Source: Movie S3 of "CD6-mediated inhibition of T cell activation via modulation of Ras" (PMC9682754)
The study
The authors express CD6 variants in Jurkat E6.1 T cells, which have little CD6 of their own, stimulate them with superantigen-loaded Raji B cells as antigen-presenting cells, and measure signalling, partly with a FRET sensor for HRas.

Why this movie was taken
It compares cells with full-length CD6 (CD6WT, left two columns) and CD6 lacking its cytosolic tail (CD6Δcyt, right two columns). Top row: MRS2, the HRas sensor; bottom row: MRS2-S17N, a mutant that cannot be activated, a control for FRET changes not due to Ras activation. #1 and #2 are two example cells per condition. Live widefield imaging at 37 °C: grey is brightfield; the colour overlay on sensor-expressing E6.1 cells is the FRET/Clover ratio, from 0.3 (dark blue) to 0.8 (red to white); a higher MRS2 ratio reports more active HRas. Raji cells carry no sensor. One frame per minute: 5 min alone, pause to add Raji cells, then 30 min. No clock or scale bar is printed.

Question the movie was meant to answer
Does the cytosolic tail of CD6 affect HRas activity when T cells meet superantigen-loaded Raji cells, and where and when does the sensor signal change?

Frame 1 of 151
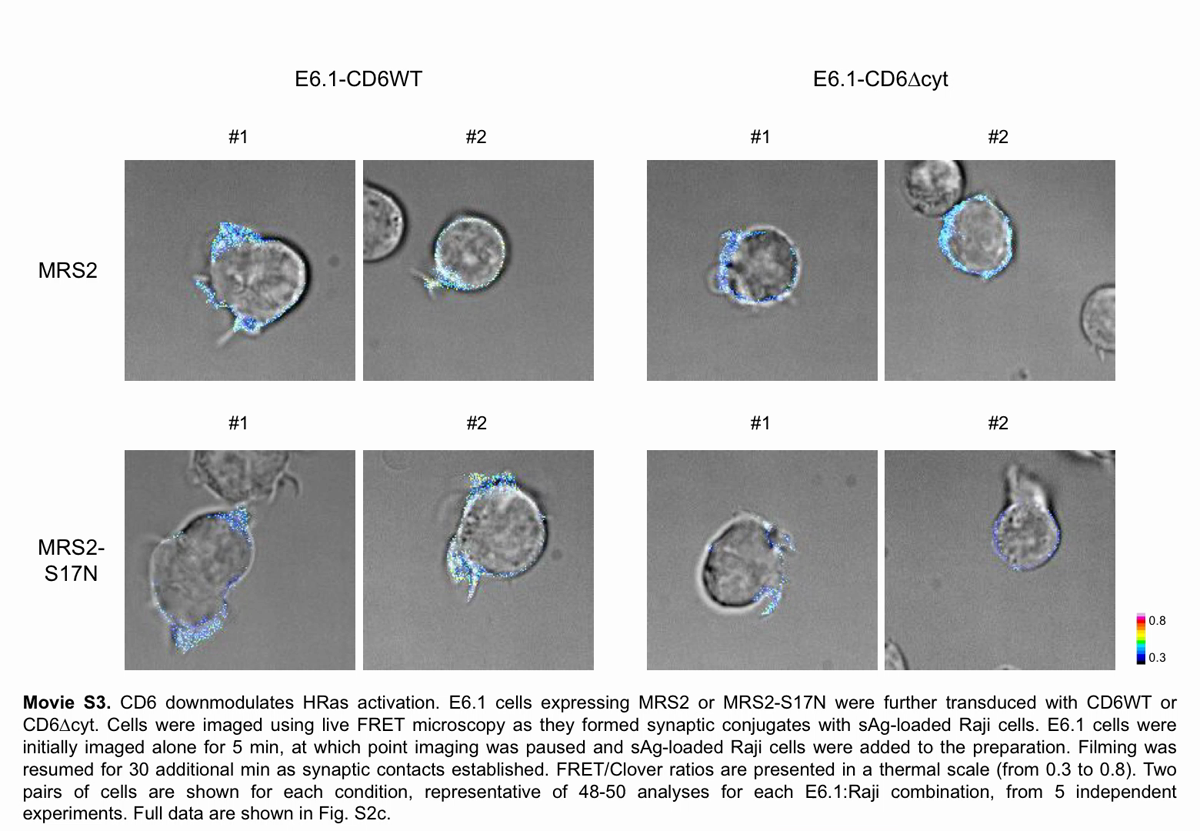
These Jurkat T cells are at rest, before Raji cells are added. Their low sensor ratios, mostly in the bottom third of the scale, fit little active HRas. MRS2 and the non-activatable S17N overlap here, so much of this baseline is probably background FRET, and each cell's later change will say more than its starting value.

The sensor signal follows the cell edge and is broadest in ruffles and protrusions, as expected for lipid-anchored HRas at the plasma membrane. Thin, folded membrane probably widens these patches, so they need not be signalling sites. Several cells are already polarised, with lamella-like or tail-like extensions. The unlabelled neighbours, one touching a CD6Δcyt MRS2 cell, are probably sensor-negative E6.1 cells, since Raji cells are not yet present.

From other work, superantigen links MHC class II on Raji cells to the T-cell receptor; Lck and ZAP-70 then phosphorylate LAT, and SOS and RasGRP1 load Ras with GTP. CD6 binds CD166 on the partner cell, and its phosphorylated tail recruits signalling proteins. CD6Δcyt should keep the adhesion but lose that recruitment, so the comparison tests whether the tail promotes or restrains HRas activation at the synapse.

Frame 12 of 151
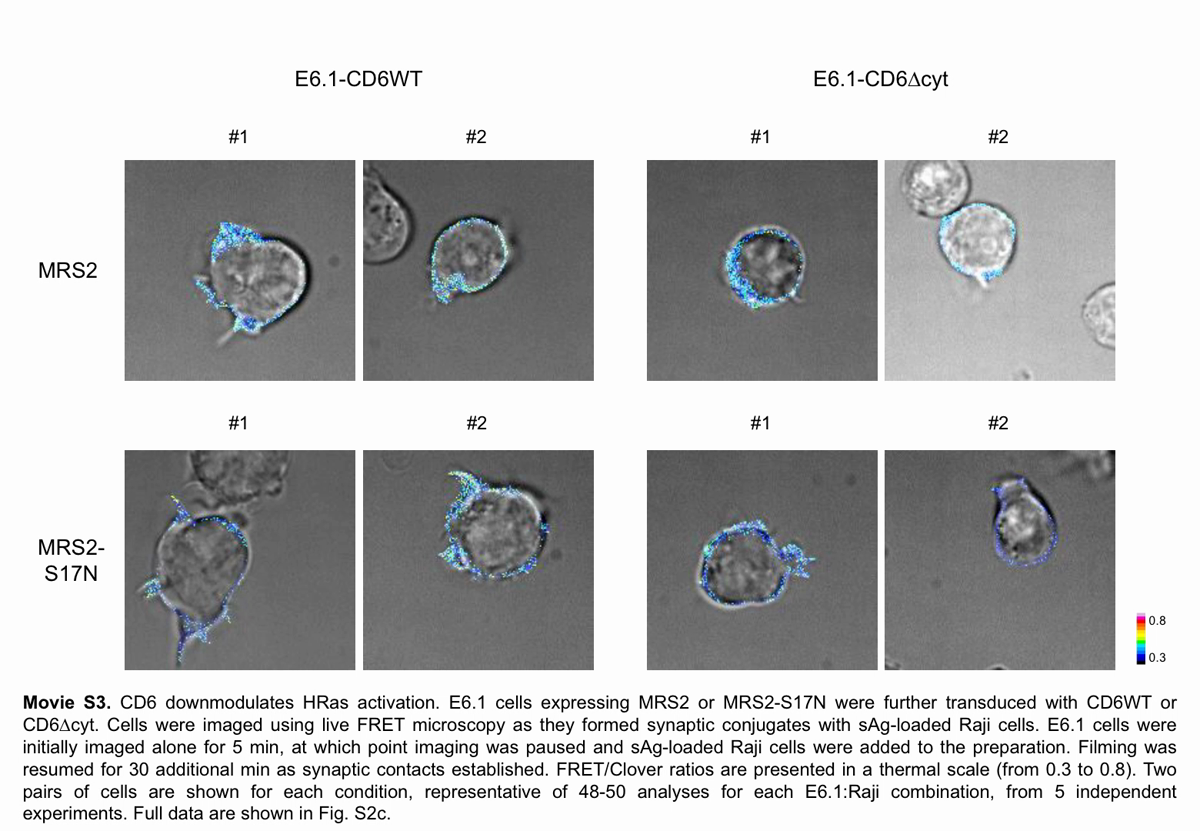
Seven of the eight T cells reshape their surfaces without a clear rise in HRas activity, and no Raji contact is visible yet. The change comes as one step, probably about a minute of cell time, because the movie holds its first image for several frames. The CD6WT MRS2 #1 image is identical, so it says nothing about whether that cell was quiet.

CD6WT MRS2 #2 draws its thin trailing process into a blunt rear, and CD6Δcyt MRS2 #1 loses its side bulge as its sensor-rich membrane becomes a broad crescent. The S17N cells remodel just as much: one CD6WT cell replaces its broad end ruffles with several spikes, and CD6Δcyt #1 now shows sensor around most of its rim. Actin turnover and myosin contraction probably drive this probing.

Since the non-activatable sensor redistributes too, these patches follow membrane folding or focus. Ratios stay low in both CD6 forms, so the tail shows no obvious effect at rest.

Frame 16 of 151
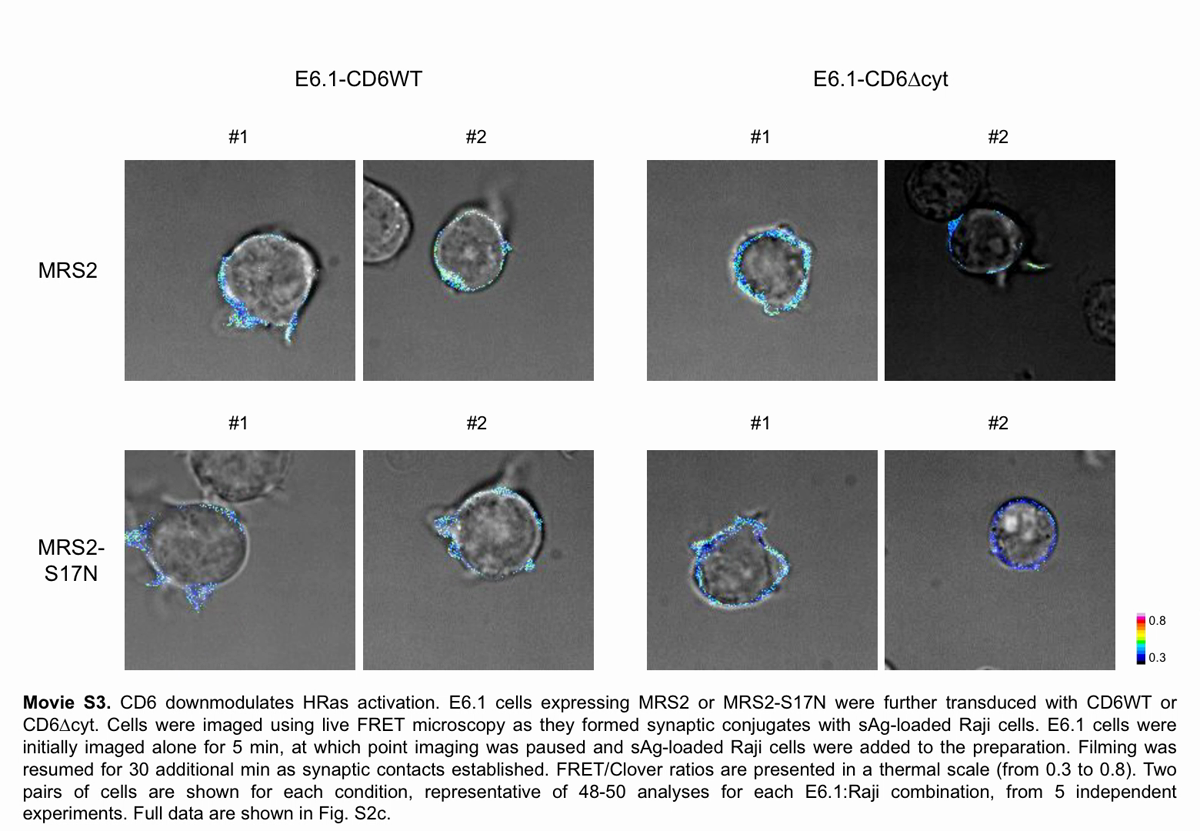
The T cells keep turning over their protrusions, but HRas still shows no sustained activation and no new partner cell has docked. CD6WT MRS2 #1 loses its large ruffle and gathers sensor-bearing folds at its opposite end, while CD6WT MRS2 #2 pulls in its blunt rear and rounds up. In CD6Δcyt MRS2 #1, the one-sided crescent gives way to sensor around the whole rim. The S17N cells change as much: CD6WT #2 retracts its long horn, and CD6Δcyt #2 resorbs its neck-like extension. Local actin disassembly and cortical myosin tension probably drive this rounding.

CD6Δcyt MRS2 #2 now has a sensor patch beside its existing unlabelled neighbour, yet its ratio stays low, so the patch probably reflects folded membrane rather than active HRas. A thin process across the cell reads higher, but dim, moving membrane gives noisy ratios. Slightly higher rim values appear in MRS2 cells of both CD6 forms, too small to suggest a tail effect.

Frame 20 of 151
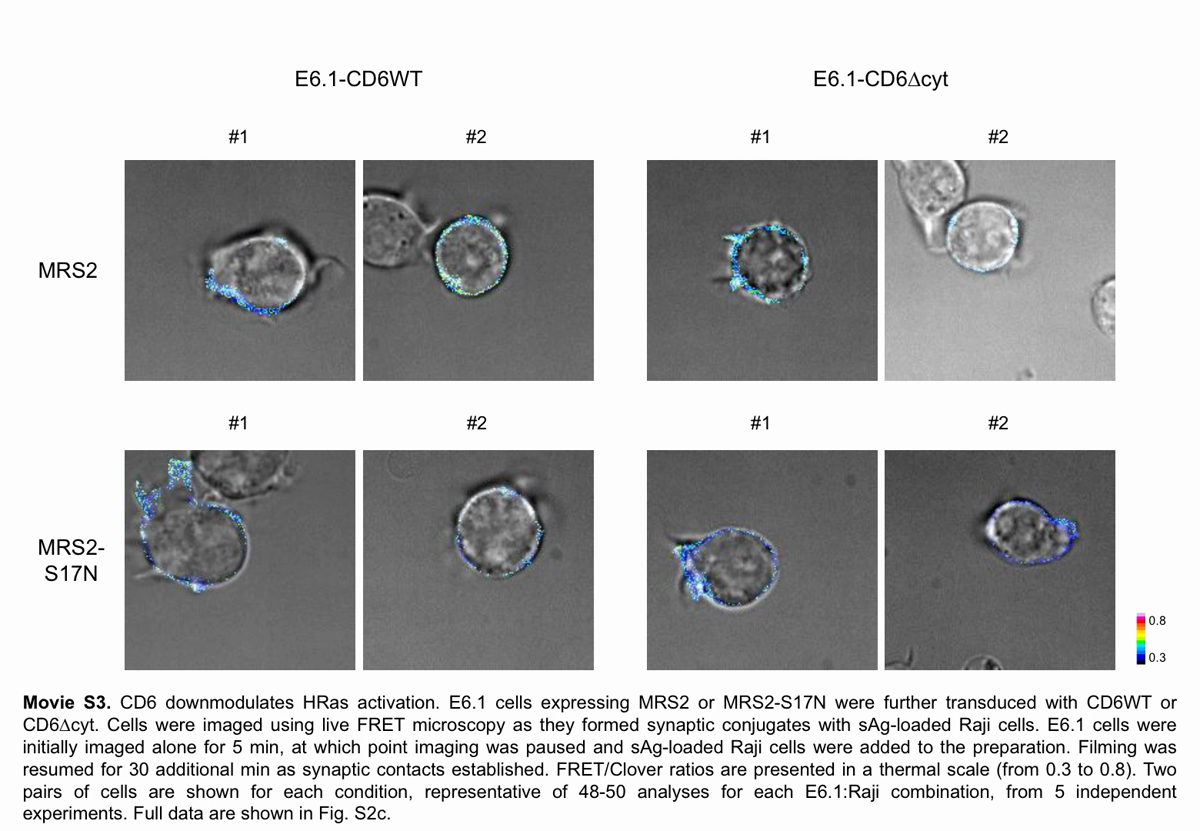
The T cells are still probing before any Raji cell docks, and HRas stays near its resting level in both CD6 forms. Their polarity is short-lived: the CD6Δcyt S17N #1 cell trades its angular, horned outline for a round body with ruffles at one pole, while its partner #2 does the reverse, stretching from a sphere to a pear shape with a sensor-rich tip. CD6Δcyt MRS2 #1 grows spikes on one side, and CD6WT S17N #2 resorbs its ruffles. Shifting sites of actin assembly and myosin contraction probably drive both directions of change.

In CD6Δcyt MRS2 #2, the patch beside its neighbour and the higher-reading process are both gone, so neither marked lasting signalling. The neighbour of CD6WT MRS2 #2 reaches a thin process to, or almost to, that cell, without a clear local ratio rise. Meanwhile CD6WT S17N #1 extends a large ruffle whose speckled ratios match CD6WT MRS2 #1 and overlap the lower values on the other MRS2 rims, so values this modest cannot be read as active HRas.

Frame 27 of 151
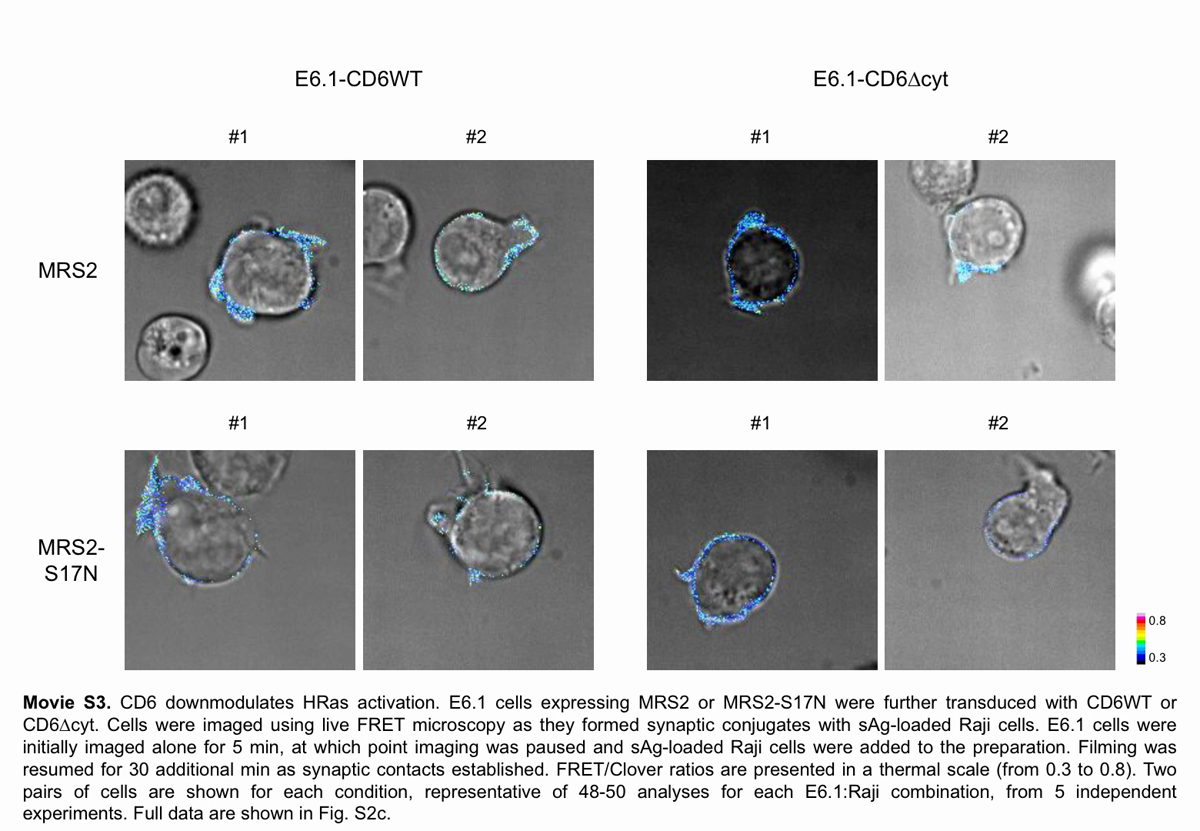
Raji cells have probably just been added, but no T cell has visibly docked with one and HRas activity stays near rest. Two round, unlabelled cells now flank CD6WT MRS2 #1 without touching it, and a bright, out-of-focus cell, perhaps still settling, appears near CD6Δcyt MRS2 #2. Because the imaging pause probably falls here, the latest shape changes may span more than a minute.

CD6WT MRS2 #2 bulges, then extends a necked protrusion away from its old neighbour, whose process has withdrawn, so that earlier approach did not mature into a stable contact. CD6Δcyt MRS2 #1 gathers sensor-bearing folds at two opposite poles, and CD6Δcyt MRS2 #2 forms a ruffle away from its attached neighbour. S17N cells also form spikes and lobes, so this is probably continuing actin-driven probing. Low ratios in both CD6 forms are expected before T-cell receptors are engaged, so the tail remains untested.

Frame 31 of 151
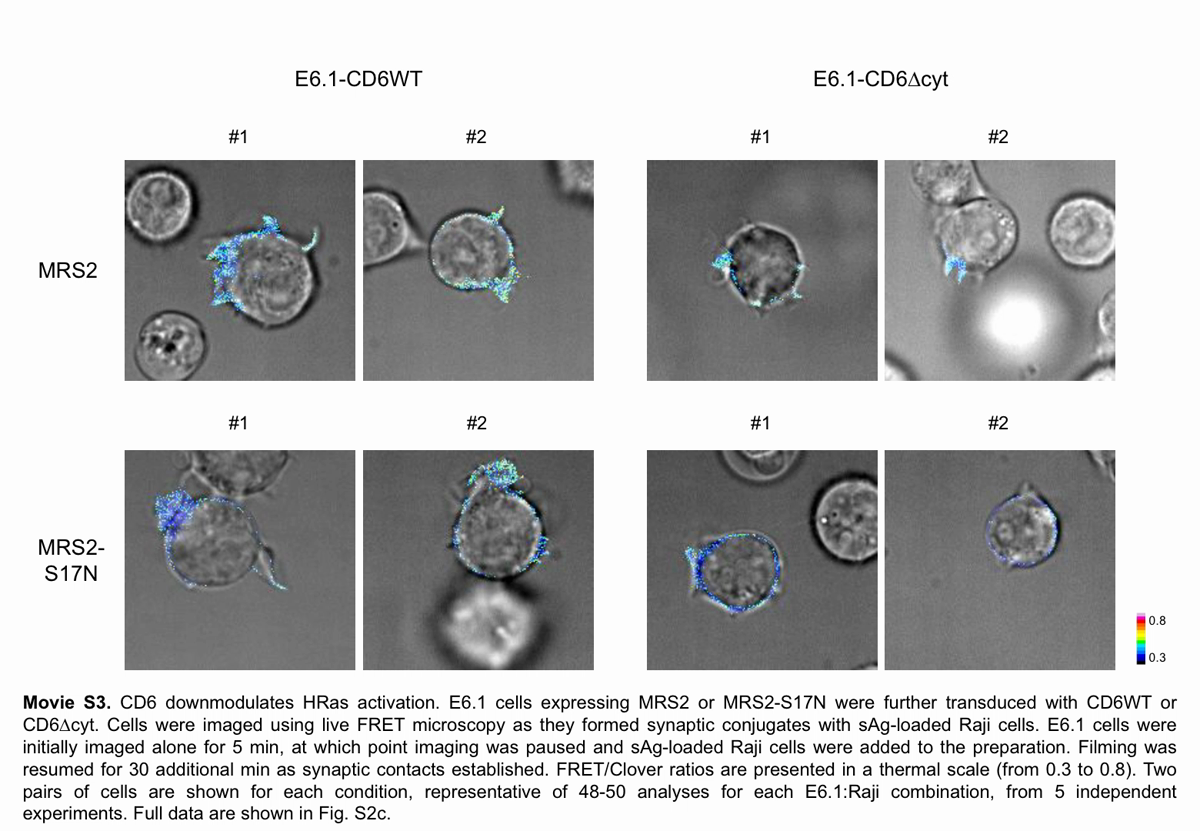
More Raji cells arrive and settle in a single step of probably about a minute, but HRas remains near rest and no T cell shows an obvious synapse. New round, unlabelled cells appear in several fields, including around CD6Δcyt MRS2 #2 and CD6Δcyt S17N #1. The cell beside CD6WT S17N #2 is well out of focus, so their overlap need not be membrane contact. Exactly five images precede the first newcomers at frame 27, which fits the 5 min alone, so the pause ended there and this is about 1 min into the encounter. The staggered arrivals fit cells sinking through the medium and landing at different times.

The T cells still probe without consistently orienting to the newcomers. CD6WT S17N #2 builds a large ruffle away from its approaching cell, CD6Δcyt MRS2 #1 shrinks its two folded poles to small tufts, and CD6Δcyt S17N #2 resorbs its neck. The old neighbour of CD6WT MRS2 #2 again reaches its rim, without a local ratio rise. Somewhat higher ratios in that T cell's protrusions overlap those in the non-activatable S17N ruffle, so they are weak evidence for active HRas or a CD6-tail effect.

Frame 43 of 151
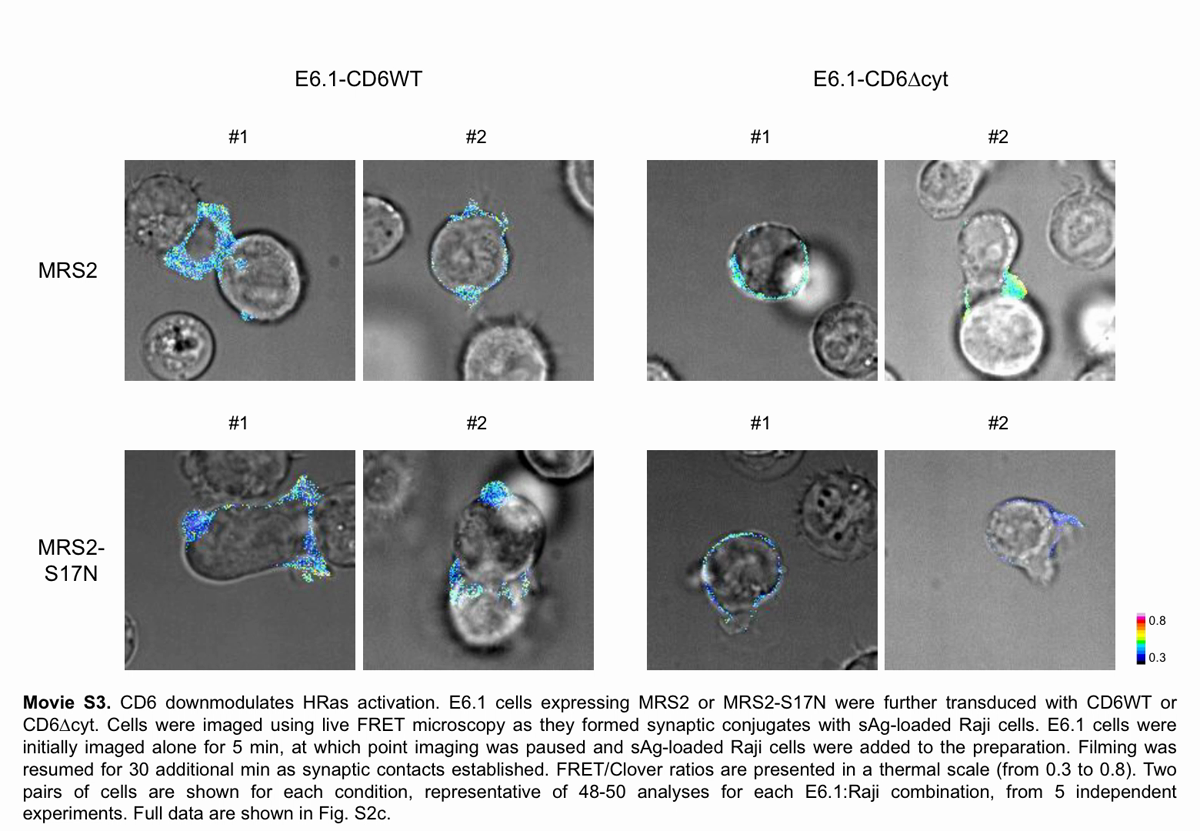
The first synapses form, and the clearest HRas activation so far appears in a T cell lacking the CD6 tail. CD6Δcyt MRS2 #2 touches a settling Raji cell with its ruffle about 2 min after imaging resumes, fills the junction with sensor-rich membrane, then by 4 min concentrates it at one side as the ratio climbs from low toward mid-scale and locally above it. CD6Δcyt MRS2 #1 rises slightly at its rim, but its overlapping partner is out of focus.

CD6WT MRS2 #1 spreads a broad lamella onto its neighbour, which opens into a ring while its ratio stays low. CD6WT S17N #1 elongates and flattens against its partner, and CD6WT S17N #2 forms a collar around the cell below, confirming contact there. Actin-driven spreading probably shapes all these junctions.

Low ratios in S17N contacts argue that membrane folding alone does not explain the CD6Δcyt rise. This fits a restraining tail, but CD6WT MRS2 #2 has not stably docked and neither CD6Δcyt S17N control has a clear partner.

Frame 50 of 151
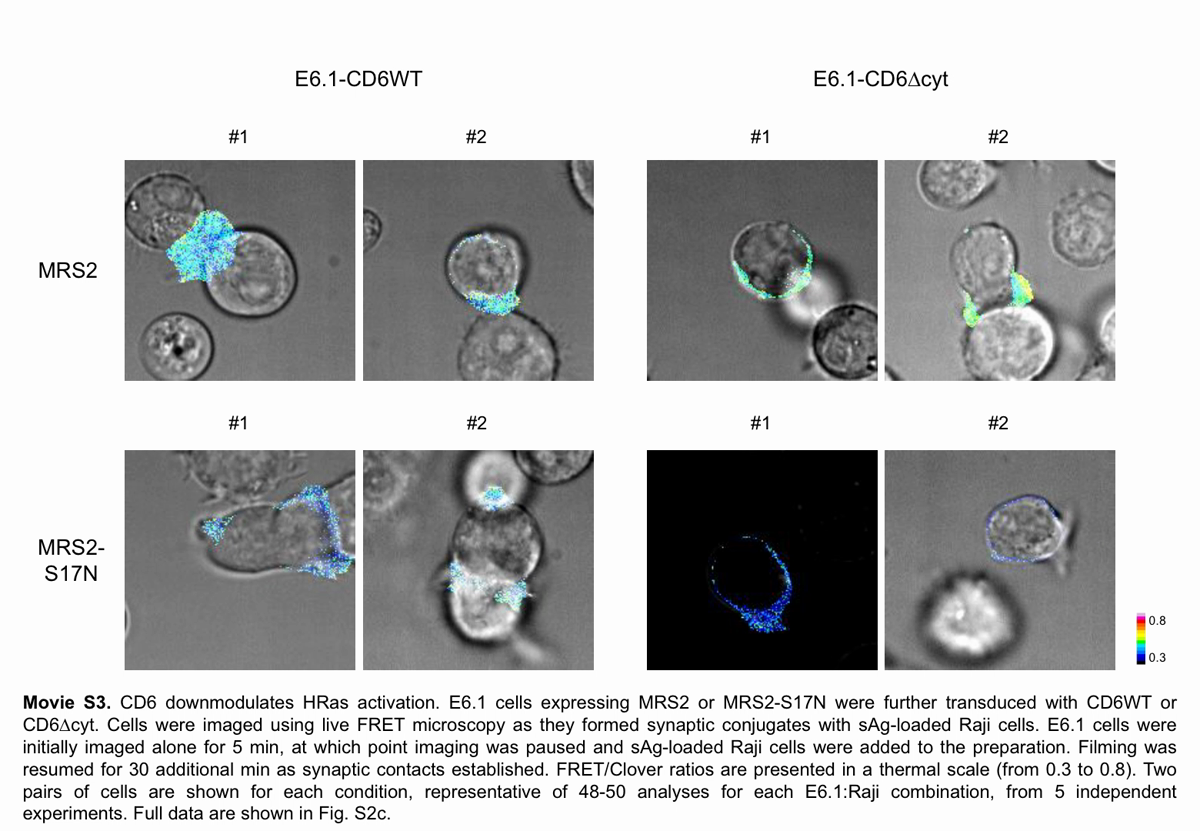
HRas activation strengthens at one CD6Δcyt contact, while CD6WT cells now also dock and respond more weakly. In CD6Δcyt MRS2 #2, a second sensor patch builds at the opposite edge of the junction; both patches approach mid-scale, and parts of them exceed it. These are probably two sides of a peripheral ring seen in profile, where actin-rich membrane grips the Raji cell. CD6Δcyt MRS2 #1 edges up along its rim and gains sensor signal over its partner, making real contact there more likely.

CD6WT MRS2 #2 reaches toward its Raji cell with a looped lamella, then flattens it into a broad cap, completing the docking missing earlier. CD6WT MRS2 #1 fills its ring into a dense sheet. Both rise only modestly, and CD6WT S17N #2 contact patches look similar, so this is weak evidence for active HRas.

CD6Δcyt S17N #1 gathers membrane into a protrusion at low ratio, so accumulation alone does not raise the signal. The contrast favours a restraining tail, but CD6WT #2 docked later, and the CD6Δcyt S17N cells still lack clear partners.

